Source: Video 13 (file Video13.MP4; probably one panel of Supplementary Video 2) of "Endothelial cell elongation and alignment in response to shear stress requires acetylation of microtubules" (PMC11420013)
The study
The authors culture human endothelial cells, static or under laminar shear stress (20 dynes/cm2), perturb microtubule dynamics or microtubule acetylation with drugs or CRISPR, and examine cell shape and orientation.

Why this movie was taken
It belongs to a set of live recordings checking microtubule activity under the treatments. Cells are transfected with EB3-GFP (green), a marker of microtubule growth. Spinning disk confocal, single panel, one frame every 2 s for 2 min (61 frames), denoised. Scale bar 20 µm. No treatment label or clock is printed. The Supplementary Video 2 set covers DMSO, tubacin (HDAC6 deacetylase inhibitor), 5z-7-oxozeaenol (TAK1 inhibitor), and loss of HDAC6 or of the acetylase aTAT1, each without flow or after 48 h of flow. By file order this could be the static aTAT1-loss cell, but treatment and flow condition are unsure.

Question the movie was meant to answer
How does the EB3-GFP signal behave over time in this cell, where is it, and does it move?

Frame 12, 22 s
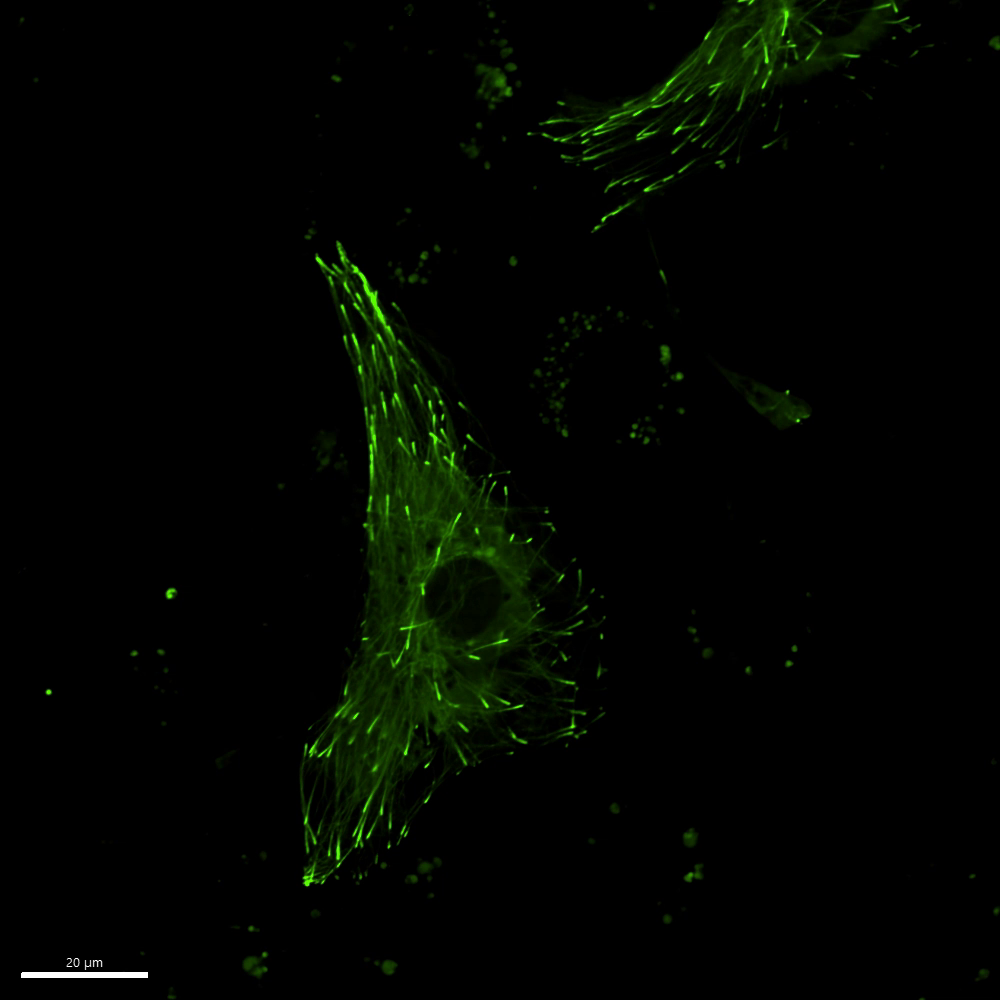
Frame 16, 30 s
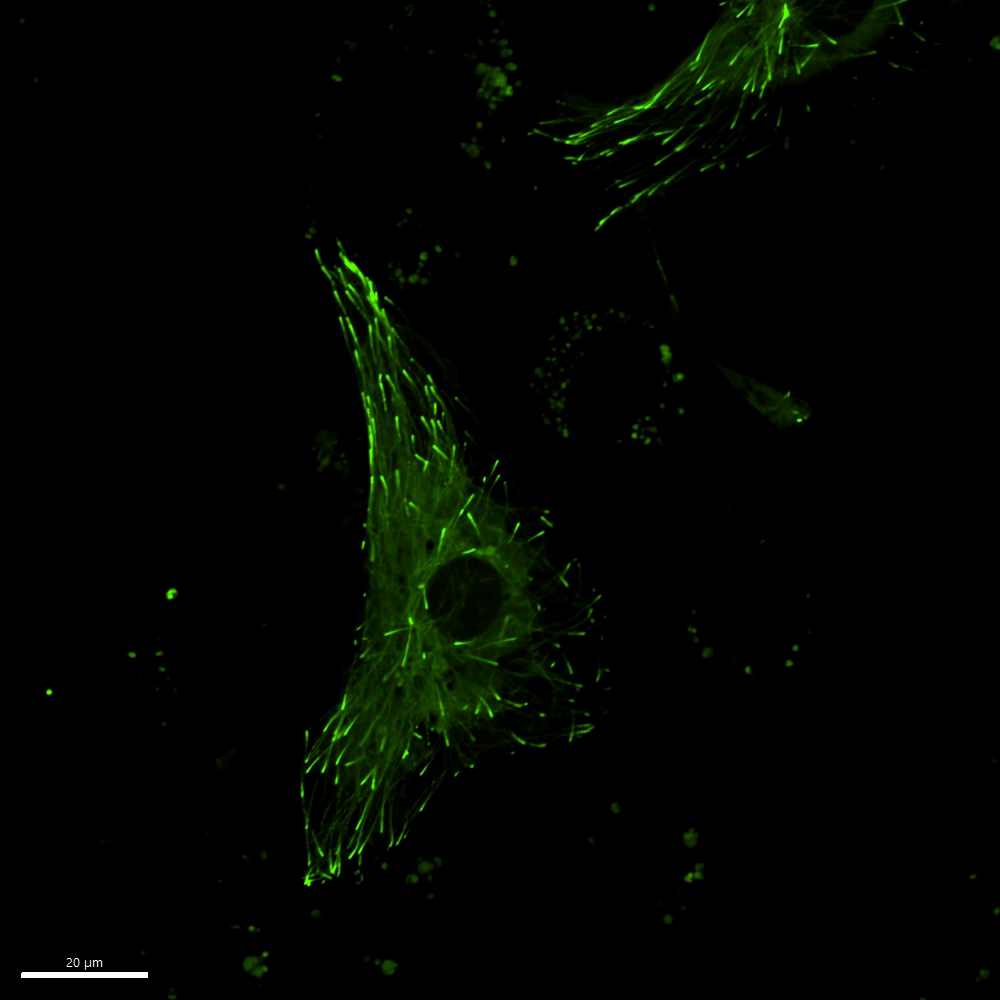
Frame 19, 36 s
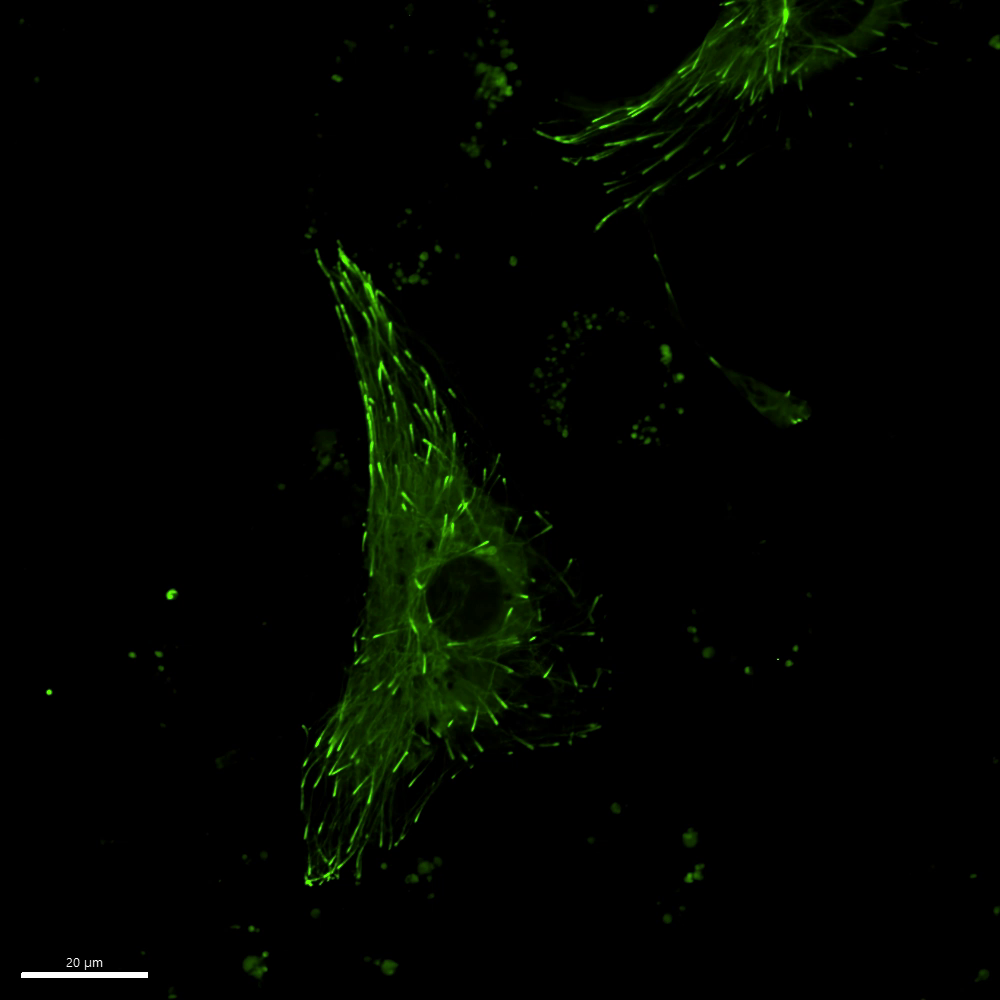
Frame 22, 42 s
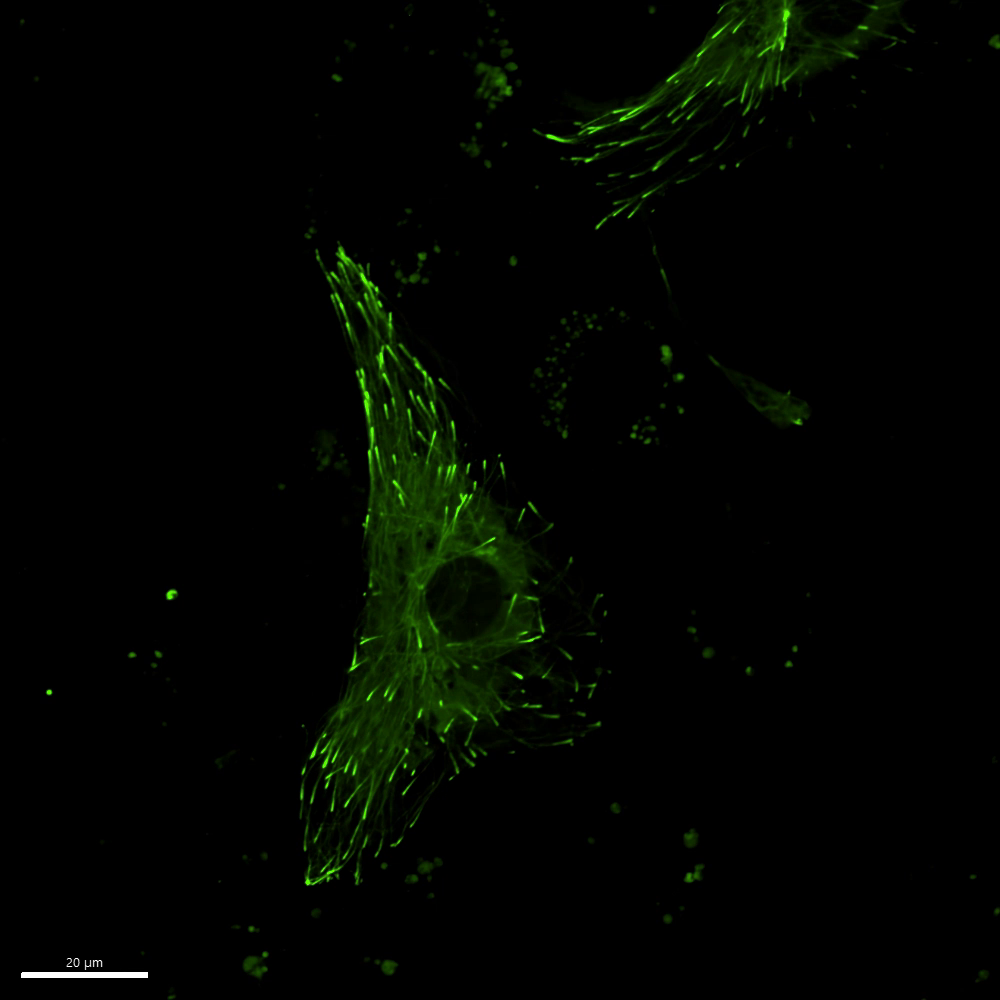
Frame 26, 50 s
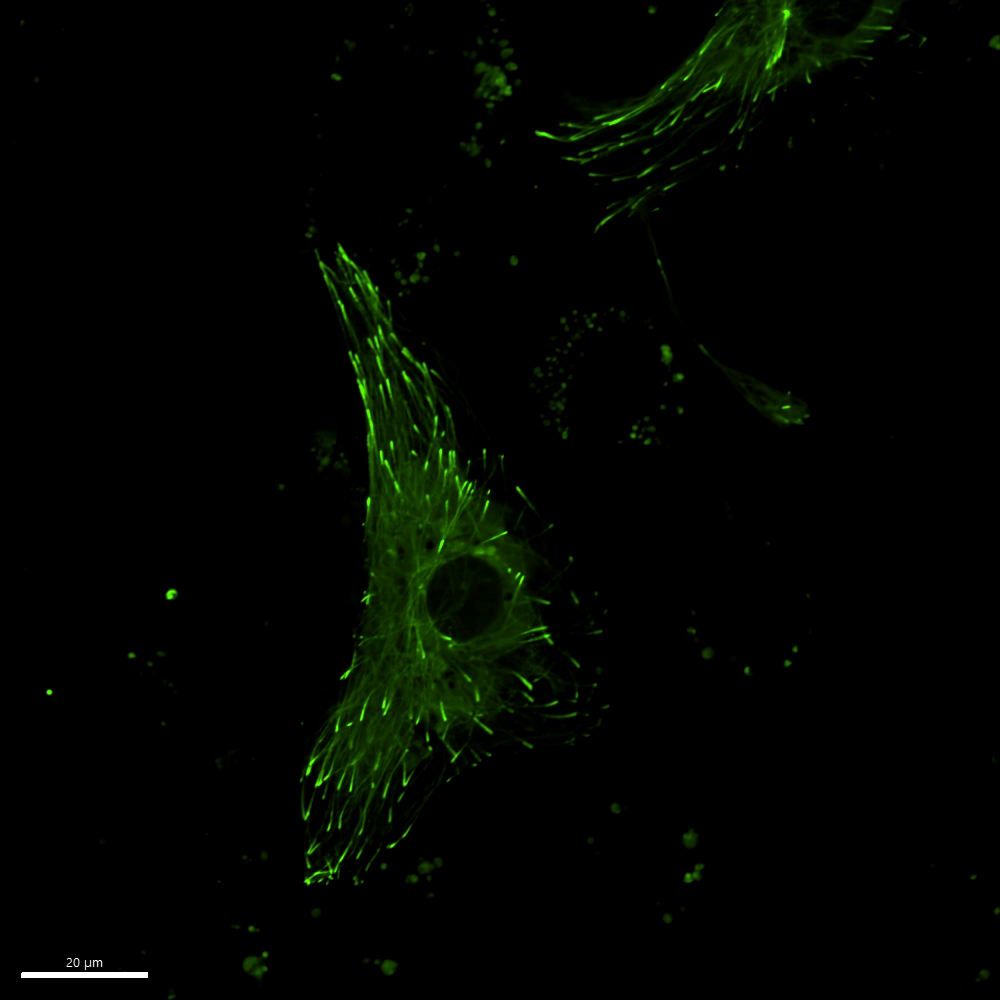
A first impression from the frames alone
Microtubules appear to start inside a thin strand and grow both ways. Seen: an end appears part-way along at about 22 s and grows toward the neighbour for tens of seconds, with no comet seen reaching that point from the patch. At about 108 s signal in nearly the same stretch splits into two ends moving apart. Inference: minus ends or rescue sites lie in the strand, far from the neighbour's bright focus. Bidirectional growth in a thin process recalls mixed-polarity neurites and would be unusual for a retraction fibre. Signal is weak and focus drifts, so an unseen comet is possible.

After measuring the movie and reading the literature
Microtubule ends diverge inside a thin cell strand
In one hair-thin strand beside a human endothelial cell, almost all growing microtubule ends travel toward that cell, but one was seen leaving a small swelling in the opposite direction just as another left it toward the cell; whether both truly began there is not settled, because part of the strand is too dark to see into.

First, the limits. This is one strand, one movie and one divergent pair. Whether ends reach the swelling from the patch side cannot be tested: that stretch reads 0-8 grey levels through most of the movie. No minus-end, tubulin or membrane label exists.

Both of the first reader's events are in the pixels. At 22-24 s an end appears as a dot in a swelling part-way along and grows toward the neighbour for over 40 s at about 0.29 um/s. At 106-110 s one blob in the swelling resolves into two ends separating at 0.27 and 0.29 um/s; fitted paths meet at frame 54. A stationary dot sits there at 86-94 s. In total I count 8 neighbour-ward tracks in the strand (perhaps 6 if some are the same microtubule) and 1 patch-ward track.

Did the patch-ward end start there? Had it only passed through, it should have come from the neighbour side. Nothing was found in the preceding 16 s: line medians 2-4 against a null maximum of 8 over 35 lines. Injecting the same comet into those frames gives 73-85, and 15-28 when dimmed to 0.3; detection fails only near 0.1-0.2. The faint strand was brighter then than when the pair is visible. So this end probably began, or resumed growth, at the swelling.

The neighbour-ward ends are weaker. A comet in the dark stretch fades in the frame where a focus-like signal in background puncta drops, and both onsets coincide with that signal rising. An unseen arrival from the patch is about as likely as a local start.

Direction of growth is firmer than origin. Most ends grow toward the neighbour, against its own outward array, and one continues from the strand base into that cell's footprint; no end is seen turning back there, and a flared web appears to join strand and cell edge. Non-centrosomal minus ends in the strand or patch would explain this, but that is inference. Overlapping processes or an old division bridge are not excluded.

The source paper uses these movies as an activity check; its passages read and Figure S1 do not treat strands or comet direction. S1E suggests a static aTAT1-knockout cell, but 0 of 5 other movies show a comparable strand, so no link to acetylation can be drawn. Non-centrosomal starts and inward growth near edges are known in fibroblasts, with a large non-centrosomal population in HUVECs. What is left as new is a single case: both growth directions in one thin endothelial strand, with local two-way initiation possible, not proven.

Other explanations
(a) Focus entry: neighbour-ward ends arrive unseen from the patch. For: dark stretch; the frame 17-30 comet extrapolated reaches the swelling near frame 40-44, where the still dot appears; both onsets coincide with the focus component rising. Against: does not explain the patch-ward end. 0.5 for B and for the neighbour-ward half.
(b) Two unrelated ends crossing at the swelling. For: 1.5 um lateral offset. Against: no patch-ward precursor, injection control positive. 0.1.
(c) Two overlapping processes of opposite polarity. For: two lines or a stub at the swelling in the maximum projection. Against: neighbour-ward comets run from the swelling to the strand base, where a flared web meets the neighbour's edge. 0.2.
(d) Late post-mitotic bridge with midbody remnant at the swelling. No history or marker; 0.1, untested.
(e) U-turn of a neighbour microtubule for the comet entering the body. No turning comet seen in frames 18-28; outward comets do reach s about 45 by frames 21-25. 0.15; continuation of A about 0.4, with A not visible between frames 25 and 27.
(f) Denoising or compression artefact: rejected; tracks last 6-24 frames at steady speeds.

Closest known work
Nearest: PMC6698575 (opened at passages), EB3-RFP in 3T3 fibroblasts: under 10% of growing microtubules come from the centrosome, clusters of growth lie within 5 um of the margin, and of 1148 edge tracks 959 grew toward the edge, the rest inward. Same: starts far from the centrosome and inward growth. Left as new here: one divergent pair and mostly neighbour-ward growth in a thin strand.
PMC5898915 (opened at passages): HUVECs have many non-centrosomal microtubules, CAMSAP2-protected; same cell type, no thin-strand comet polarity in the passages read.
PMC5304320 (opened at passages): EB3 comets emanate acentrosomally within neurites, notably tip and base; neurons.
PMC8467045 (opened at passages): microtubule-containing nanotubes with centrosomes; no comet polarity in the passages read.
PMC4476149 (not opened; abstract opening): nanotubes in endothelial cells.

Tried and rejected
A common origin for all strand comets: against, since tracks also first appear at s=57, about 72, 222 and 257. Patch-side precursor search: uninformative, dark stretch. The automatic tracker stuck at the window edge for the neighbour-ward half of the pair and one patch comet; the pair half was refitted, the patch comet dropped. Comet A as the only sensitivity control was judged too weak (different frames), so a synthetic injection was run; it fails below about 0.2-0.3 brightness. Other movies as controls: no strand.

